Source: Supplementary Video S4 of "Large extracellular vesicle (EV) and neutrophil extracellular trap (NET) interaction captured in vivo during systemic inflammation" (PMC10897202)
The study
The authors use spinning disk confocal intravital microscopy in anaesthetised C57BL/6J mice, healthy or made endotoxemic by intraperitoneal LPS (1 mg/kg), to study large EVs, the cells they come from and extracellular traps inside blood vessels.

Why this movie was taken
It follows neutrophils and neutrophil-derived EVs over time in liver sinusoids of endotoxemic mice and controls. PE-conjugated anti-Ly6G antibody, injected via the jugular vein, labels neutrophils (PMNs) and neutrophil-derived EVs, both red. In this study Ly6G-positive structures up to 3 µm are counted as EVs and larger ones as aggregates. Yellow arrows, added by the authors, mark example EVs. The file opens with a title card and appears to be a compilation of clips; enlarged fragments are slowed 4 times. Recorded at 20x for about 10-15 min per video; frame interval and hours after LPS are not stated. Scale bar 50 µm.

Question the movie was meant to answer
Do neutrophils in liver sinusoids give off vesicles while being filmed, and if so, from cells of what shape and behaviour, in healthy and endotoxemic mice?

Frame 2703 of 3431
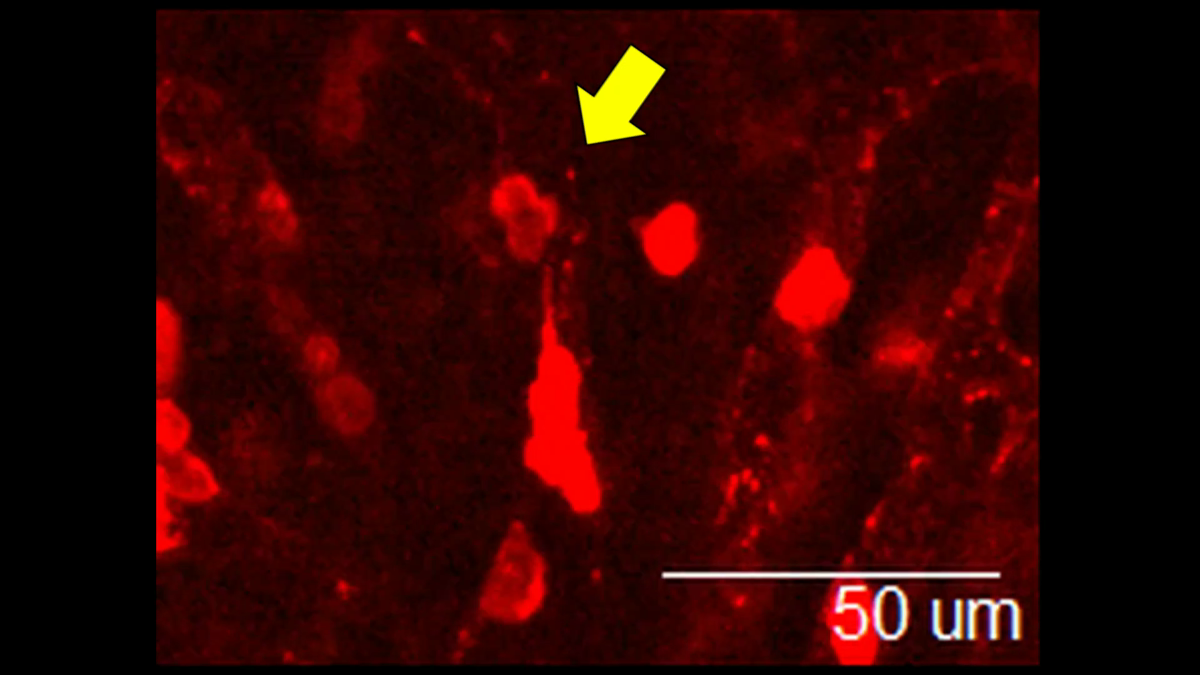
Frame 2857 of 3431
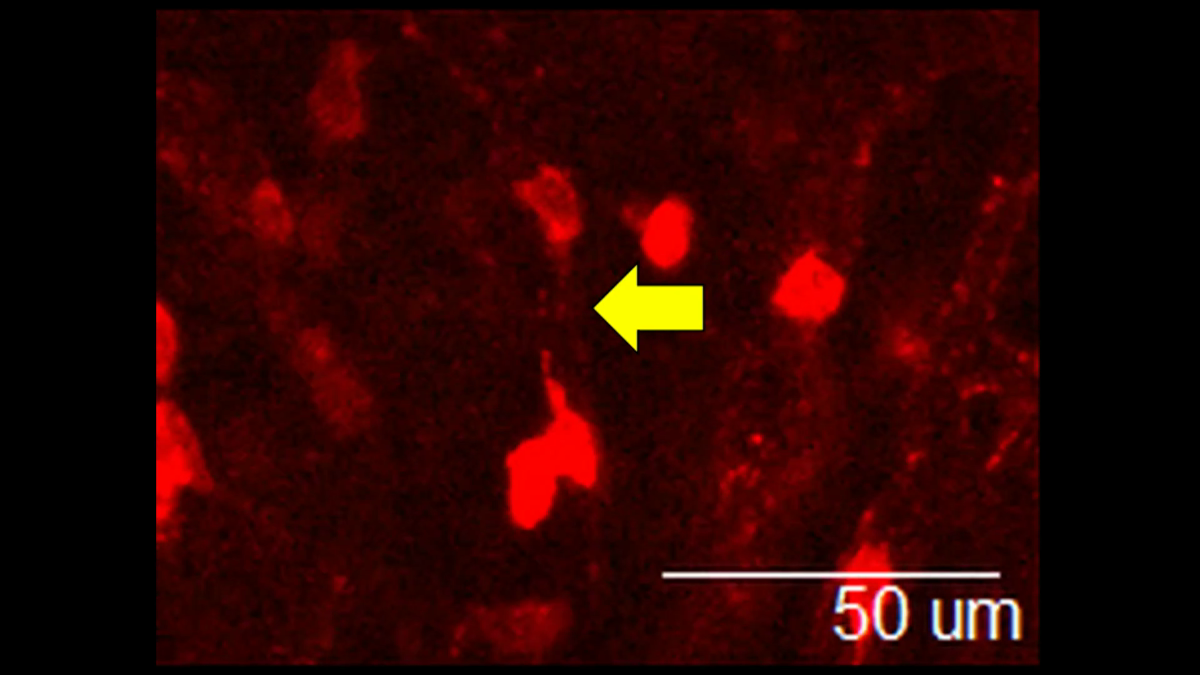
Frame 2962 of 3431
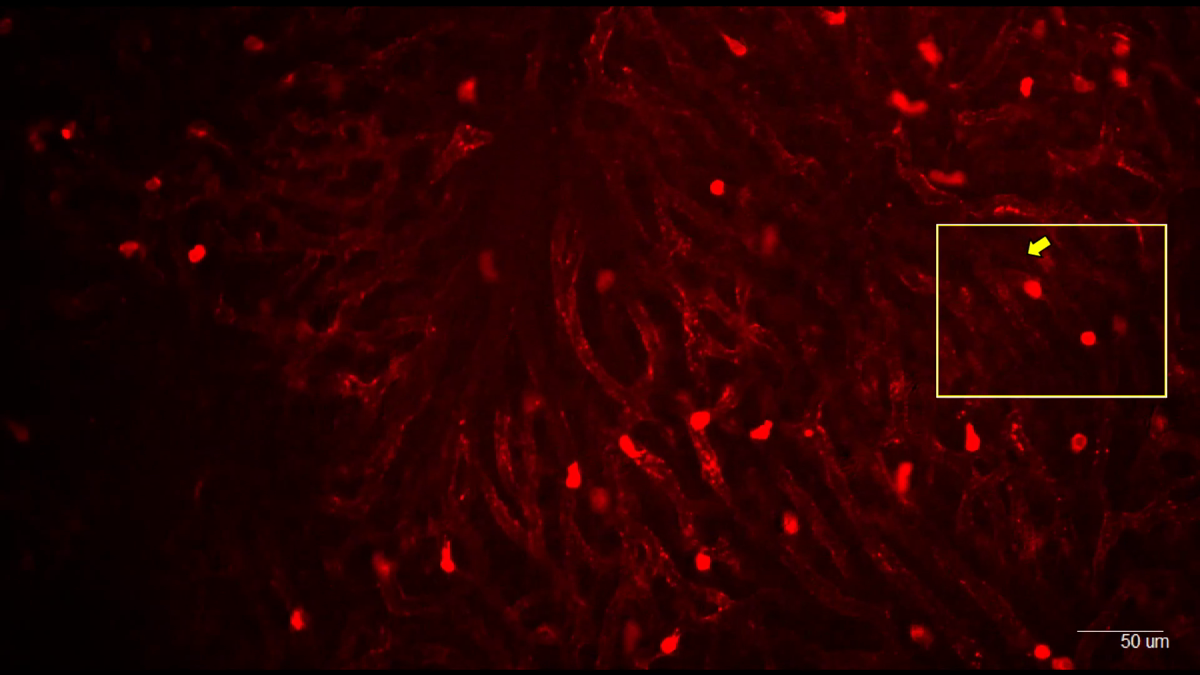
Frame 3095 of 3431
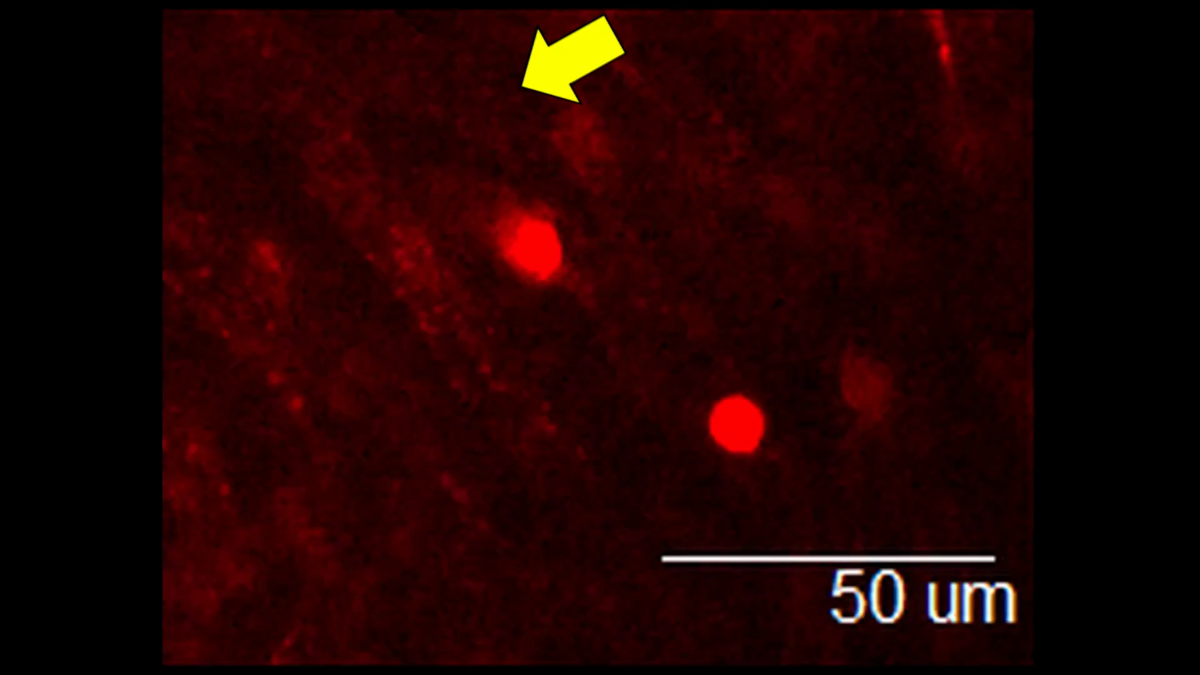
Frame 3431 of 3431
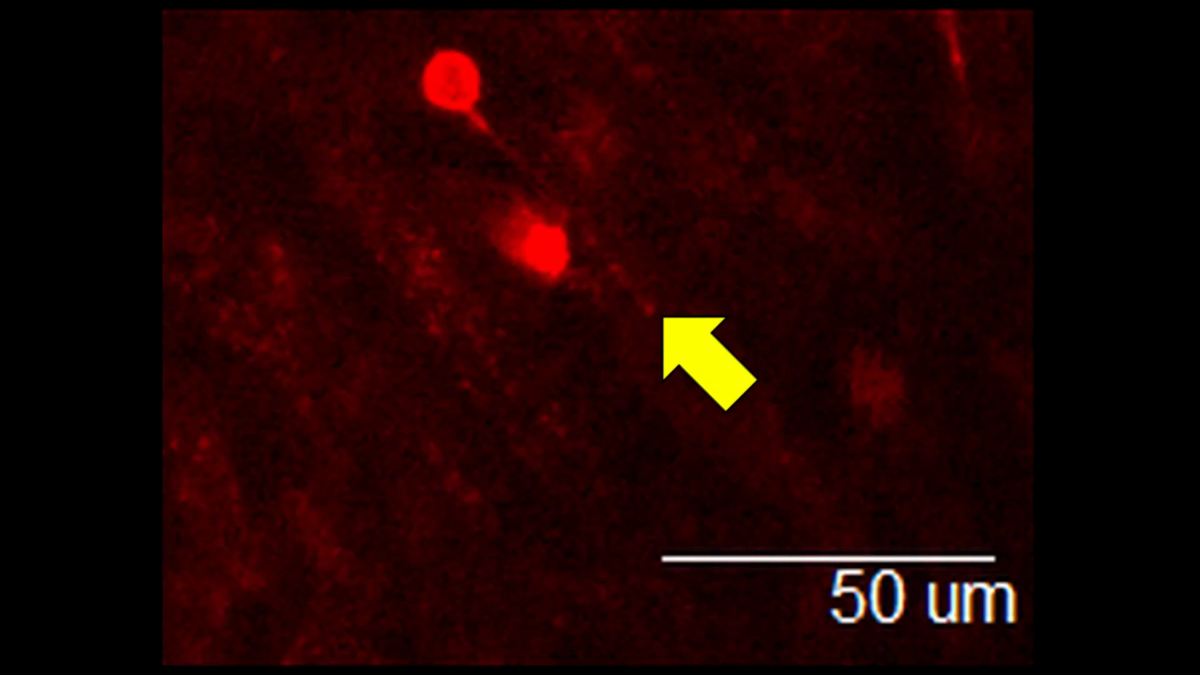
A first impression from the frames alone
Shed bead runs about 30 µm back along the parent's track, slowing, and skirts the neighbouring neutrophil. Seen: a bead of about 1-1.5 µm sits on the tail at 3235; it then moves backward around the neighbour on the side the parent used and settles beyond it. Inference: slowing along the parent's path fits recoil of a long stretched membrane tether with its other end still anchored near the starting position. If so, vesicles are delivered to where the cell had been parked, not to where they broke off, so the place where an EV is found would mislead about where it was released.

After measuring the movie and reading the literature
Shed neutrophil bead runs back along its trail
In a mouse liver vessel, a small bead that came off the tail of a moving neutrophil travelled about 30 µm straight back along the cell's path and stopped; recoil of a stretched membrane strand is the likeliest cause, but blood flow was not measured, and a similar stepwise return was seen once in a healthy mouse.

What could not be tested comes first: there is no plasma tracer, no second membrane dye and no real frame time, and cell tracks gave no flow direction. So the backward travel is seen; its cause is inferred.

In the 24 h clip a round neutrophil runs some 70 µm past a stationary neighbour and stops. A bead on its tail stays put for about 40 display frames, then runs 30 µm back in about 100 frames, fast at first, then slowing to a plateau. An exponential approach fits better than constant speed, with or without a stop, though the course stalls and jumps beside the bright neighbour. Other spots hardly move and none above threshold travels along a track. Drift or focus cannot explain it.

Two details of the first reading change. The bead does not skirt the neighbour; it keeps within 0.8 µm of a straight line. It does not return to the parking place; it stops 27-29 µm short, about halfway.

In the healthy clip one bead comes back about 18 µm in steps and settles 4 µm from an older, motionless bead, within the footprint of the parked cell. Its identity across a detection gap is inferred. In all, 2 of 3 tracked beads went backward and 1 of 2 ended at the parking place.

A thread becomes visible beside the settled 24 h bead where none was detectable while the bead was parked near the parent. Straight path, slowing and thread suit recoil of a wall-anchored tether, which I put at about 0.55. Several measurements go the other way. The anchor region was faintly bright before the parent passed, the parent made no forward hop at release, bead signal fell, the bead backed up 1.5 µm at the end, and the thread was not seen over its full stretched length. The parent's late tail, grown in the bead's direction, would also fit flow. Flow followed by capture gets about 0.30, sliding on an intact thread 0.12.

The paper reports release in real time, says EVs rolled in healthy mice and adhered at once in endotoxemia, and in the passages and Figs 3 and 4 I read gives no backward motion; other figures were not opened. The nearest work I opened shows long, beaded, load-bearing neutrophil tethers in a flow chamber, and trails from detached uropods. What remains new is two backward-travelling beads in living sinusoids, and a caution that a bead's resting place need not be its release place. Tracer beads, a membrane dye and frame times would decide.

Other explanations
1) Bead detaches, is carried or rolled by plasma flow, then caught at a sticky site (about 0.30). For: flow direction unknown; faint material already near the stop; the parent later regrows an ~11 µm tail (read by eye) in the bead's direction while hardly moving; stepwise healthy case; the authors call such motion rolling in healthy mice. Against: slowing along a straight line, round parents moved the other way in both cases, other beads stay still (though they may be adherent). 2) Bead slides along a thread still attached at both ends (about 0.12). For: late tail and faint line from the parent. Against: the 6-9 µm line was there before the parent passed. 3) NET strand or neighbour pulls it (about 0.02): no NET stain here. 4) Drift, focus or splice (about 0.01): excluded by still spots and continuous frame differences except where the arrow moves at 3277.

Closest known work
Nearest opened: PMC4928115 (passages), rolling mouse neutrophils in a flow chamber form load-bearing tethers up to 30 µm, some with grape-like beads; breakage at the substrate gives a forward microjump and sometimes a sling. Same: long beaded tethers. Differs: in vitro, breaks at the substrate end and stays with the cell; here the bead leaves the cell and goes back, with no forward jump. PMC7806483 (passages): elongated uropods detach as trails; no backward travel in the passages read. Not opened: PMC3514515 (tether retraction of human neutrophils, cited in PMC4928115; unavailable); PMC9950420 and PMC11473597 (abstracts, migrasomes on retraction fibres); PMC11031483 (abstract, neutrophil microparticles by intravital microscopy). Left as new: two backward-travelling beads in living liver sinusoids, one per condition.

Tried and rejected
Flow direction from wide-field cell tracks: three tracks over 15 px, and the tracker missed the parent, a case known to move, so the null carries no weight. Thread across the whole gap: segments beside the neighbour are spoilt by glare, 37.5-40 µm by the arrow, and the 6-9 µm line pre-existed. Membrane gathering during recoil: not seen, signal falls from ~13,500 to mostly 8,000-10,000, later 3,500-7,000. Forward hop of the parent at release: not seen. Other backward beads in S2, S3, S5: none recognised, sampling too coarse.

